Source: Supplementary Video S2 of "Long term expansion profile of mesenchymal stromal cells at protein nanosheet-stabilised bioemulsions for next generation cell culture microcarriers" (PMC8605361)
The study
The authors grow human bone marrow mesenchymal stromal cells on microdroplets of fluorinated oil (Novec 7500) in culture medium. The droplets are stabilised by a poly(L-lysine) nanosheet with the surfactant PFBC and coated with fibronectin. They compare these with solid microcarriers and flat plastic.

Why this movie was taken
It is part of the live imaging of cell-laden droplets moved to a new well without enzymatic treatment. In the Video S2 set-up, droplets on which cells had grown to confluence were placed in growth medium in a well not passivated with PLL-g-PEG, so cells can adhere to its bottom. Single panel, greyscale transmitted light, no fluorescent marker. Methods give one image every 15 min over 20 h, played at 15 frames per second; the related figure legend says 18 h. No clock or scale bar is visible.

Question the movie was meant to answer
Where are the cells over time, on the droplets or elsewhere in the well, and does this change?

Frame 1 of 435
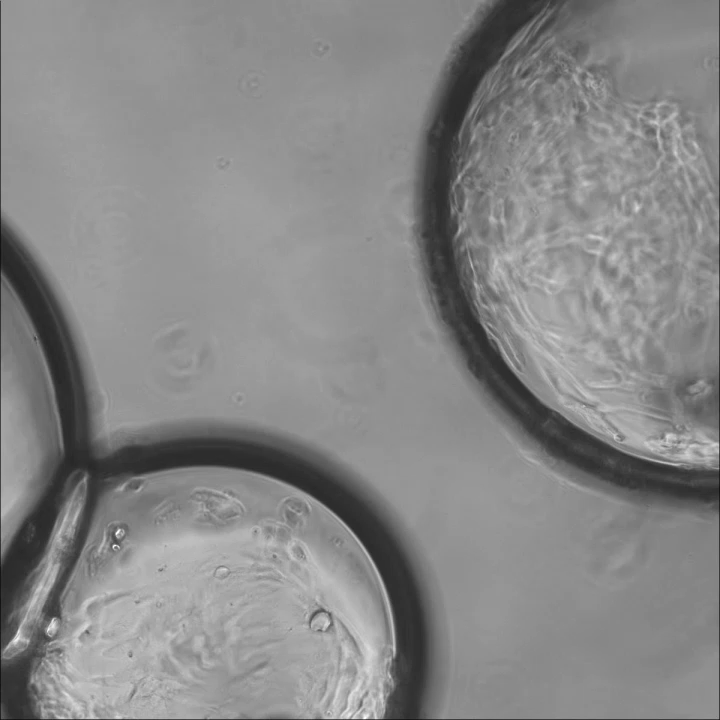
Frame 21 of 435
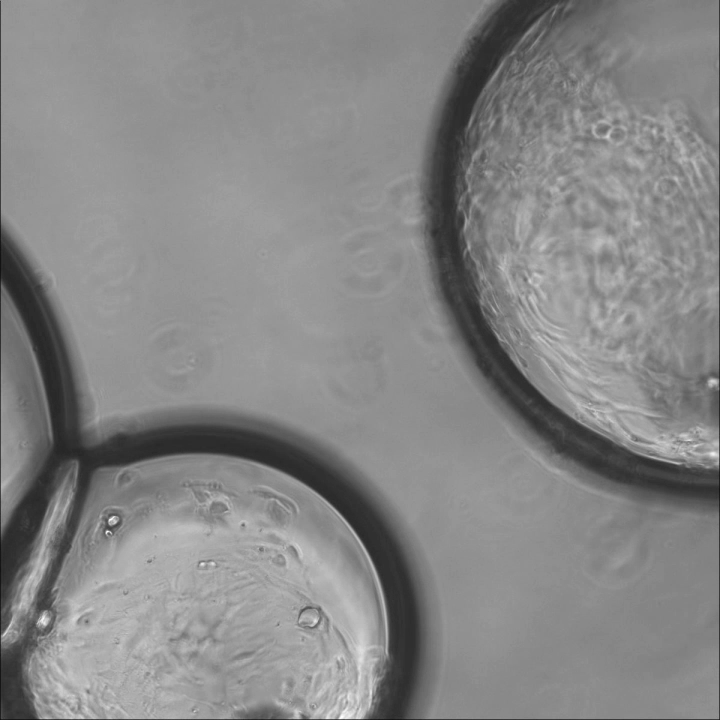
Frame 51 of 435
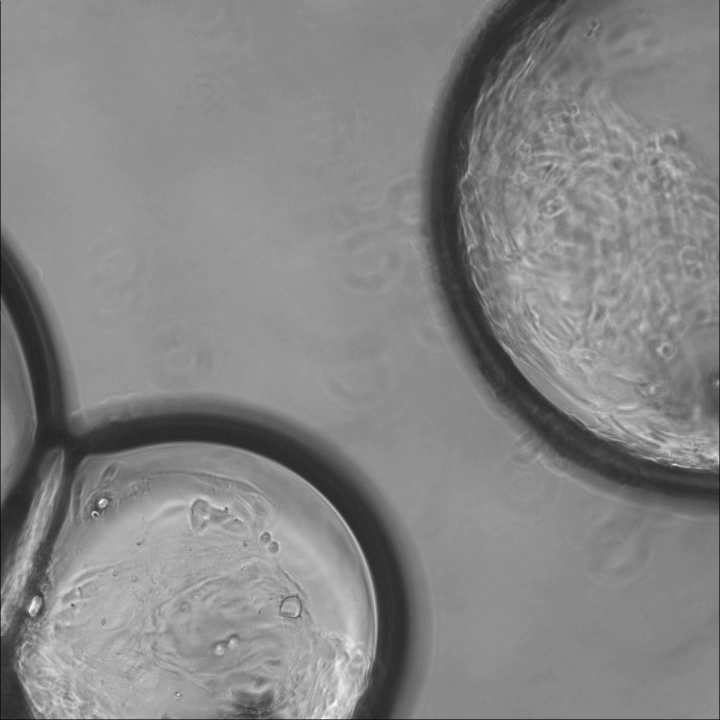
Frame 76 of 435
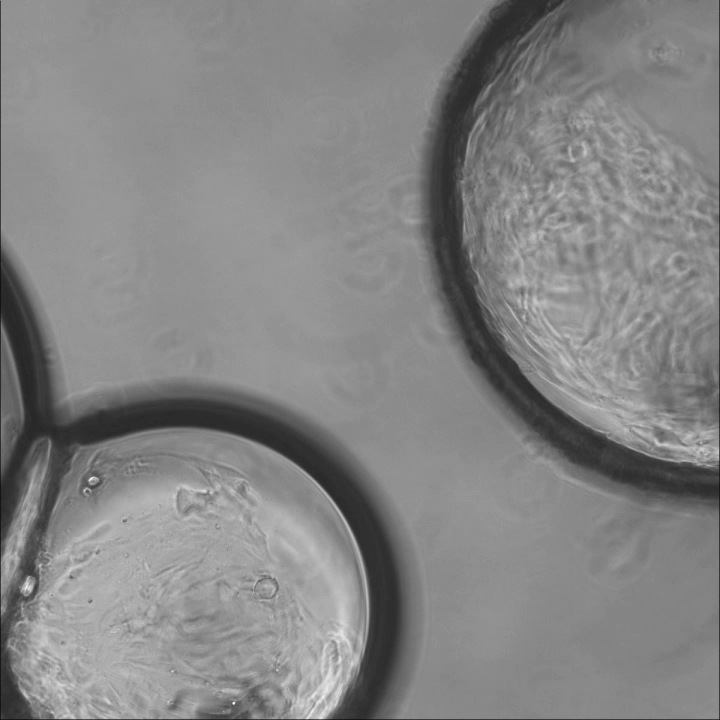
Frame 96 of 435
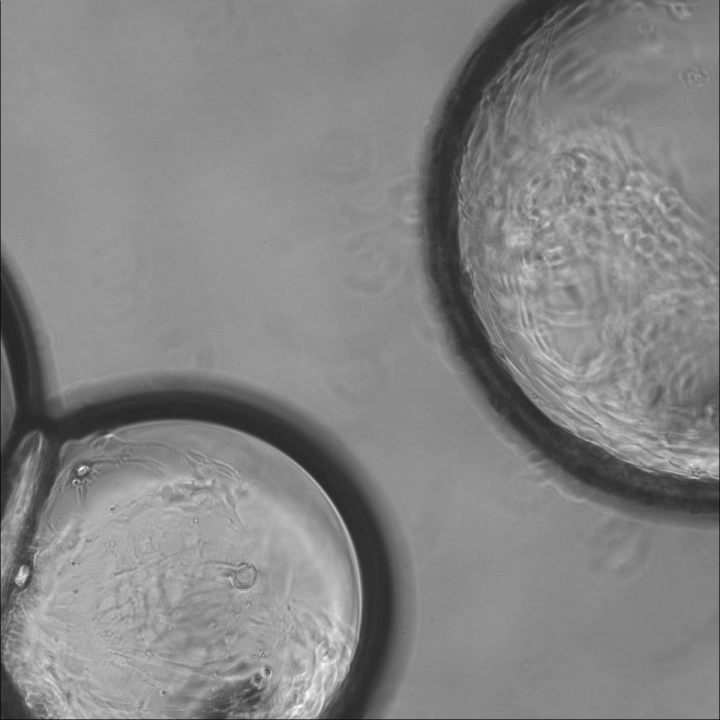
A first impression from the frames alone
Two landmarks in one sheet converge, so the sheet appears to shorten as well as rotate. Seen: the bright pair stays close to the droplet contact from start to finish. The unspread body moves steadily toward it, and by eye their projected separation falls to roughly half by frame 316. Inference: rigid rotation alone should also carry the pair over the rim, so the layer between them is probably being shortened by contraction or surface flow. Foreshortening near the rim is an important caveat. The notes left shortening versus rotation open, and these landmarks could separate them.

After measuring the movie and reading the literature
Stem cell layer on oil droplet shrinks
On one oil droplet, markers inside a layer of stem cells move to about half their distance apart while one side of the droplet becomes bare, so the layer shortens as well as turns, although the cause was not tested.

Mesenchymal stromal cells covering an oil droplet are placed where they can crawl onto the well bottom. The paper shows this movie in Fig. 3D and reads the emptying droplet as cells migrating away. I asked whether two natural landmarks in the cell layer, a bright pair near the droplet contact and a rounded unspread body, truly come together or only seem to on a turning sphere.

What could not be tested comes first: there is no inhibitor, nuclear label, nanosheet bead or z-stack, so the cause is open, and landmarks exist on one droplet only.

On that droplet they do come together. After about ten nearly still pictures the projected distance falls from 219 to 99 px by frame 316, then levels off. On a sphere the arc halves, with a ratio of 0.45-0.55 for every radius and centre error tried. The pair stays at almost the same distance from the droplet centre, so foreshortening is not the cause. The first reader's remark that rotation should carry the pair over the rim is not strictly needed: rotation about the pair would leave it in place, but would keep the distance constant, which fails.

Other landmarks agree late in the movie: 6 of 6 distances among four landmarks fall to 0.59-0.73, and the best rigid rotations leave errors of up to 21-52 px. Image flow shows area loss together with rotation, with opposite sign when time is reversed, and passes synthetic controls.

Several measurements limit this. The late area rate ranges from -0.2 to -1.9 % per picture with the mask threshold. Two distances lengthen early, and pair-to-A shortens little. The strip between body and free edge widens from 34 to 66 px. Thus strain is uneven, mixed with shear and collective movement. The same strip shows the edge travelling with the sheet, which argues against simple loss of edge cells there.

Across 4 droplets in both movies, area loss is clear in 2, weak in 1 and absent in 1, so I do not generalise.

Active contraction is the likeliest cause, supported by eye by wrinkles and a concave edge, but it is inferred. Contraction and aggregation of MSC layers on fluorinated droplets is already described (PMC7984227), as are folding on flat oil (PMC5485050) and contractile fracture of these nanosheets (PMC11468436). What remains is one quantified example that separates shortening from rotation, in a movie whose cleared area the paper treats as evidence of transfer.

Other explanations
1. One rigid rotation: rejected; maximum residuals 21-52 px and halved arc. Rotation does occur in addition. About 2 %.
2. Foreshortening or refraction by the oil: body contrast changes early, suggesting a focus shift. But a fixed monotonic radius-to-angle map would have to reconcile a pair-body azimuth gap falling from 116 to about 33 degrees at similar radii (geometric inference). About 3 %.
3. Pair belongs to the contact or neighbouring droplet: would weaken that one distance; body-A, body-K, body-D and D-K shorten without it. It lies inside this rim with cells around it. About 10 % for the pair, little effect on shortening.
4. Cells leave the layer one by one for the well bottom or neighbour and the rest closes up: the paper's emphasis, and cells do appear on the bottom. The edge-body strip did not narrow, but losses inside the sheet, out of view or through the contact were not tested. About 25 % as main cause.
5. Collective migration towards the contact with crowding there, without sheet tension: fits uneven strain. About 15 % as main cause.
6. Nanosheet dragged or fractured with the cells: not separable here. About 35 % as contributor.
7. Tracker drift or noise: opposed by time reversal and synthetic controls. About 1 %.

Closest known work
Nearest: PMC7984227 (opened): MSCs on perfluorocarbon droplets aggregate on reaching confluency 'due to the contraction of the interface'. Same: MSCs on fluorinated droplets and contraction. Differs: no stiffened nanosheet; passages read have no strain or landmark tracking.
PMC5485050 (opened): MSC sheet detachment and folding into aggregates on a flat FC40/medium interface at day 6, attributed to stretching of protein and matrix. Differs: flat, no tracking in the passages read.
PMC11468436 (opened): contractile forces fracture weak PLL nanosheets, opening gaps. Differs: fractures and still images.
PMC9869332 (opened): bioemulsion culture; no sheet shortening in the passages read.
PMC8046983 (not opened, abstract): released MSC sheets contract 2.4-fold in diameter.
Left as new: a time-resolved separation of shortening from rotation on one nanosheet droplet during supposed transfer.

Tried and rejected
Unmasked area fit gave about zero strain after u45. I masked to textured sheet afterwards, a choice made after seeing that result; a later threshold scan shows the late rate rises with the threshold, so only the sign is claimed there. Tracer grid under six projections: medians and sums disagree (0.45 and 0.73), not relied on. Dots F and early H: identity insecure, not used; a check stopped with an error before its check picture. Free-edge detection at u60 jumped to the lower lobe and was discarded. A nominal cumulative area loss of 62 % is not one material patch. Absolute times not claimed: the 15 min interval, 18 h and 20 h disagree with 87 pictures.

